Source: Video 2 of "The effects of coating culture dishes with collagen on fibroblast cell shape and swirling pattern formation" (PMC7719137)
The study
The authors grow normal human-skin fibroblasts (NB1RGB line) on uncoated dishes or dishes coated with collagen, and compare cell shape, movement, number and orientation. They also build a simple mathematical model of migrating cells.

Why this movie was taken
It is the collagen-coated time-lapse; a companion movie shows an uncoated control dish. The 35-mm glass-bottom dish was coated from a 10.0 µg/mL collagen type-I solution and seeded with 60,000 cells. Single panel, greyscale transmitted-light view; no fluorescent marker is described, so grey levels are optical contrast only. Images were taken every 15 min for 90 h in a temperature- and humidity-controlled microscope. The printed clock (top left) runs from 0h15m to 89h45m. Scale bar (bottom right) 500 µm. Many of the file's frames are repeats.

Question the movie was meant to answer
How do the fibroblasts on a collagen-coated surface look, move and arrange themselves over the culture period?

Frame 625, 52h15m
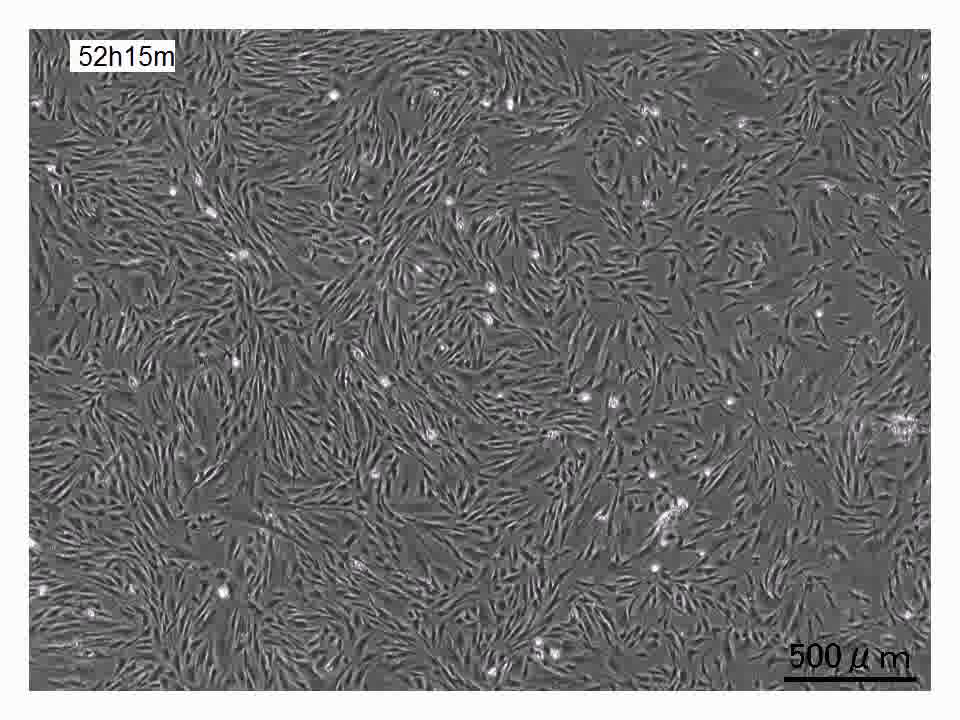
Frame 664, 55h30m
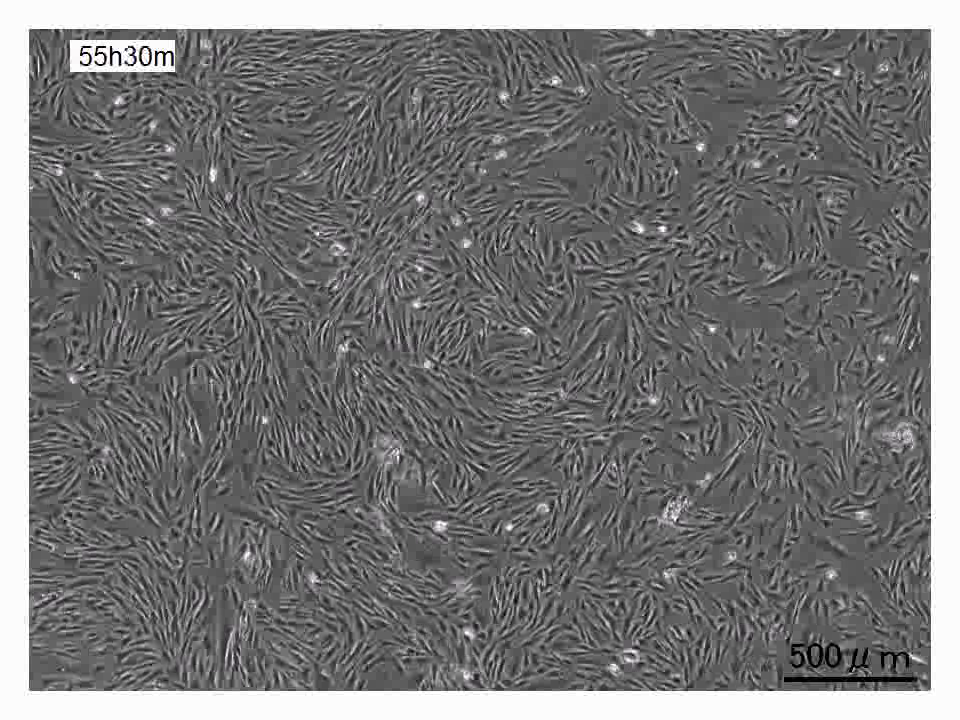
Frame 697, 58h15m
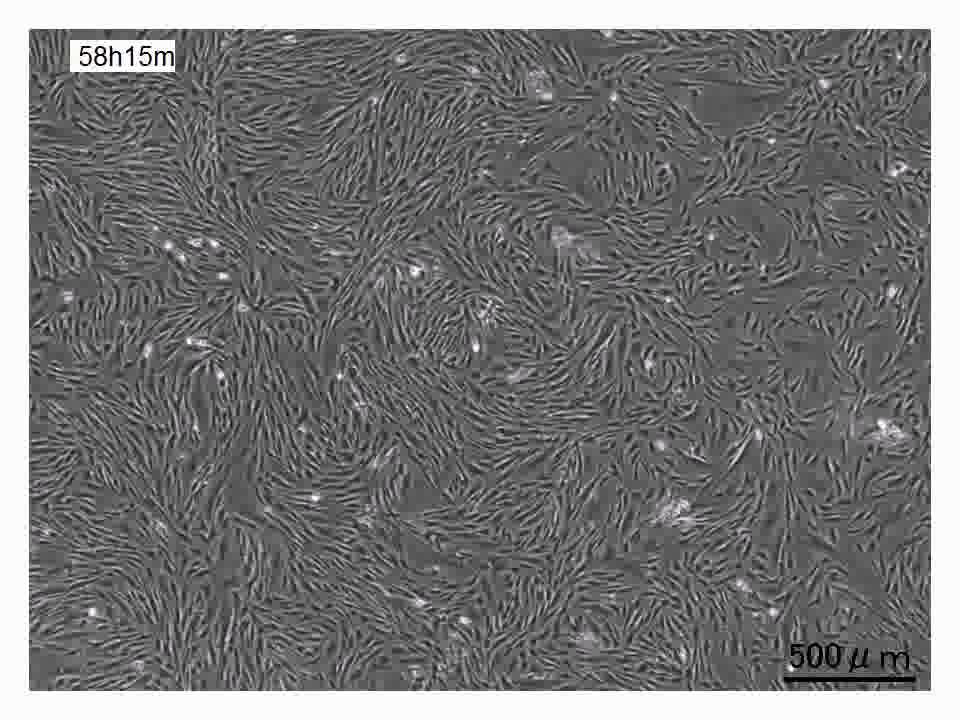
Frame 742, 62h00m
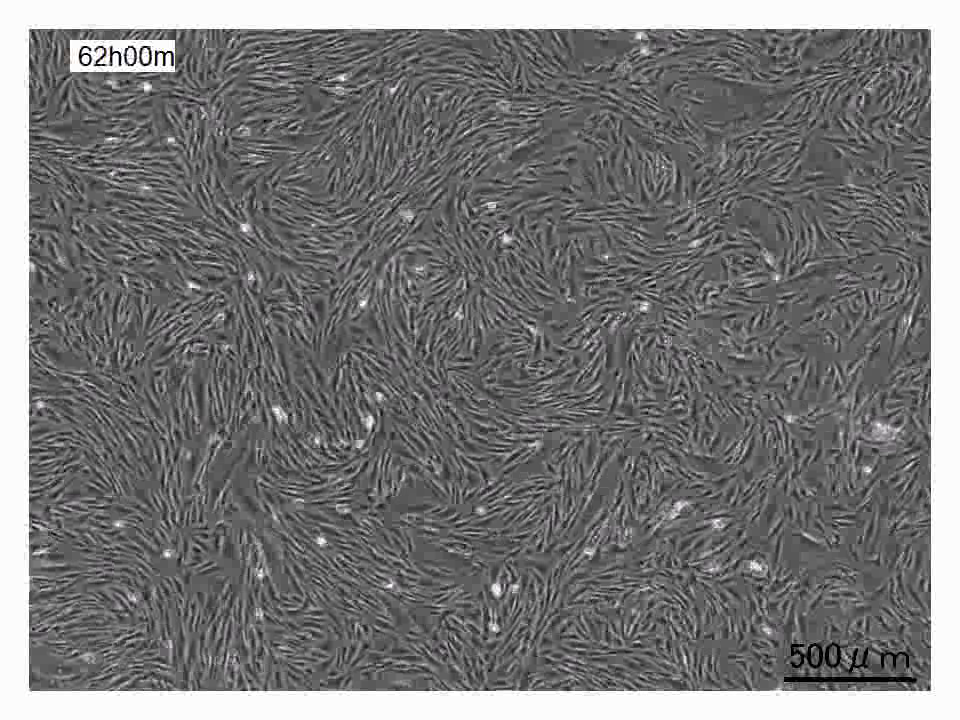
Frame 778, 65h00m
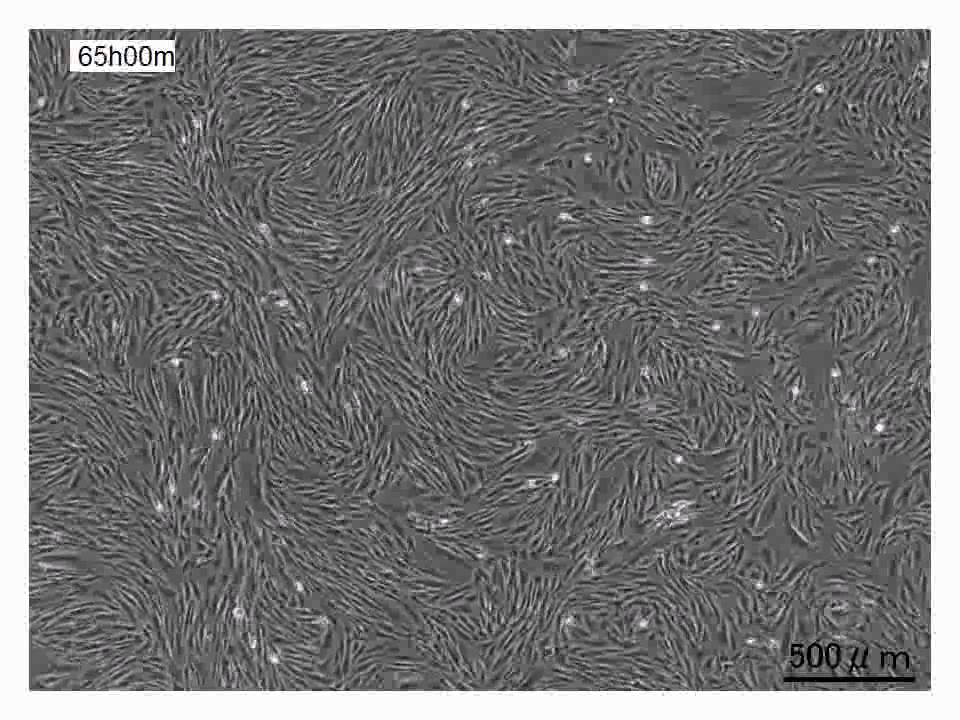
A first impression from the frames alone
A gap at a three-way junction stays open while a larger gap elsewhere is closed. Seen: a bare patch is present in the lower centre from about 50 h, shifts slowly toward the sparse side, and is a clear triangle roughly 150 to 200 µm across from 82 h to the end. Over the same period the large upper gap is crossed and closed by roughly 77 to 79 h. I cannot prove from sampled frames that the lower gap is one continuous hole. Known: a three-fold junction matches a minus-half orientation defect, and some elongated cells are depleted from such sites. Inference: fate of a gap may depend on border orientation more than size, because cells tangent to the edge slide past it.

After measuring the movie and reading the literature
One small bare spot outlasts a larger one
As skin cells filled one collagen-coated dish, a small bare spot stayed open to the end of filming and from about 74 h lay at the meeting point of three differently aligned groups of cells, while a hole about four times larger closed; other spots with the same layout did close, so the layout alone does not decide which spots survive.

Fibroblasts are spindle-shaped and line up in patches. Where three patches meet, the pattern is a minus-half defect. The question was whether such a junction keeps a bare spot open.

The observation holds for one gap. A triangular bare patch lies in the lower centre of the coated dish until the end. Overlap tracking links it back to about 50 h, but it is fragmented near 56-58 h and recognisable as one gap only from about 60 h. At 66 h it covered about 7,000 µm² and the upper gap about 28,000 µm². The upper gap closed by about 78 h, apart from a remnant beside it. The lower one fluctuated without net shrinkage and ended at about 11,000 µm². Of 13 gaps at 66 h it alone reached the end in forward tracks, although looser linking also joins fragments of a right-hand gap. In the uncoated dish 0 of 26 lasted.

The interpretation has counts against it. Four gaps with charge -1/2 at 66 h all closed, and the survivor was not among them: its contour became -1/2 only at about 74 h, then stayed so in 9 of 9 samples. The upper gap had been -1/2 intermittently and was neutral in 6 of 6 samples while closing. Late in the coated movie 11 of 14 minus-half defects had no gap near them. Charge alone therefore does not decide survival; a stable late charge may help, on the strength of one case.

There is wider support in the coated movie only. Minus-half sites were emptier than plus-half sites (20 and 21 tracked defects after 66 h, p=0.004; p=0.014 without the two prominent gap areas). The uncoated movie shows no such difference (20 and 23, p=0.42). With one field per coating, a coating effect is not established.

The proposed mechanism, cells tangential to the edge sliding past it, is not supported: after 74 h the surviving border was near random (0.28-0.45 within 30° of tangent), while the closing one was 0.47-0.61. The survivor had, however, a tangential border at about 68-70 h. Cell paths, floor coating and cell supply were not measured.

The parts of the source paper I could open report no gaps; Supplementary Figure S3 could not be displayed. Depletion at negative defects is already in print, nearest in fibroblasts on imposed defects (PMC10372565) and in glioma culture (PMC12247727). Persistent holes with tangential borders are modelled for epithelia (PMC13469578). What is left as new is one followed gap that became minus-half late and stayed open. Many fields per coating, with late-stage charge against gap lifetime at matched size and density and a stained floor, would test it.

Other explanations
1. Chance, or late closure after filming stops (0.3). For: one survivor; its charge came after it had already lasted; minus-half gaps of 66 h closed. Against: no shrinkage in the last 16 h and -1/2 in 9 of 9 samples.
2. Adhesion-poor or badly coated patch (0.15). For: nearly stationary after 74 h. Against: moved about 170 µm in all, and cells occupied its final site at frames 739-835. Not excluded without a stain.
3. Size or local density alone (0.07). Against: six of the other 12 gaps were larger, all ended in forward tracks; the survivor's surroundings were fuller (texture 23.1) than the upper gap's (20.2). But several of the other gaps in equally full or fuller surroundings closed, as ordinary filling would predict.
4. Very flat cell or video compression that looks bare (0.03). Compression does give blocky flat areas, but the triangle persists through refreshed frames with moving borders.
5. Stabilisation by tangential border cells, as modelled in PMC13469578: not supported after 74 h; cannot be excluded for 68-70 h, when the border was tangential.

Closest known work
Nearest: PMC10372565 (opened by keyword), 3T6 fibroblasts on ridges imposing +1 and -1 defects. It states that several cell types congregate at positive and disperse at negative defects, though not universally, and its model gives below-average density near -1 even with shape-independent division. Same: fewer cells at negative defects, fibroblasts. Differs: imposed integer defects and density, not the fate of an open gap.
PMC12247727 (opened by keyword): glioma culture, density 11% lower at -1/2 cores and 7% lower at +1/2. Same: half-integer depletion. Differs: no gaps followed.
PMC13469578 (opened by keyword): persistent holes in a model of epithelia, stabilised by tangential border cells, citing MDCK work. Same: persistent hole and orientation. Differs: holes open in a confluent sheet.
PMC10019763 (opened by keyword): myoblasts pile up at stationary +1/2 defects; passages read do not concern gaps.
PMC10112887: abstract only. The neural-progenitor study was not retrieved.
Left as new: one followed pre-confluence gap that became minus-half and stayed open.

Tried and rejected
Texture threshold 5.5 missed visible gaps; 9-9.5 recovers those seen by eye. First lineage script gave no output and was rerun. Frame-level defect statistics repeat the same defects, so tracked defects became the units. Growth of the lower gap, claimed in my first draft, withdrawn: it had been as large at frames 755-763. Charge at 66 h as predictor of survival: fails, 0 of 4. Border tangency as cause: not supported. Size as predictor: fails in this movie. Stage drift: one debris patch shifted within a range of about 6 px, less than the 44-px movement after 66 h but not far below the movement after 74 h, so late motion is not claimed.

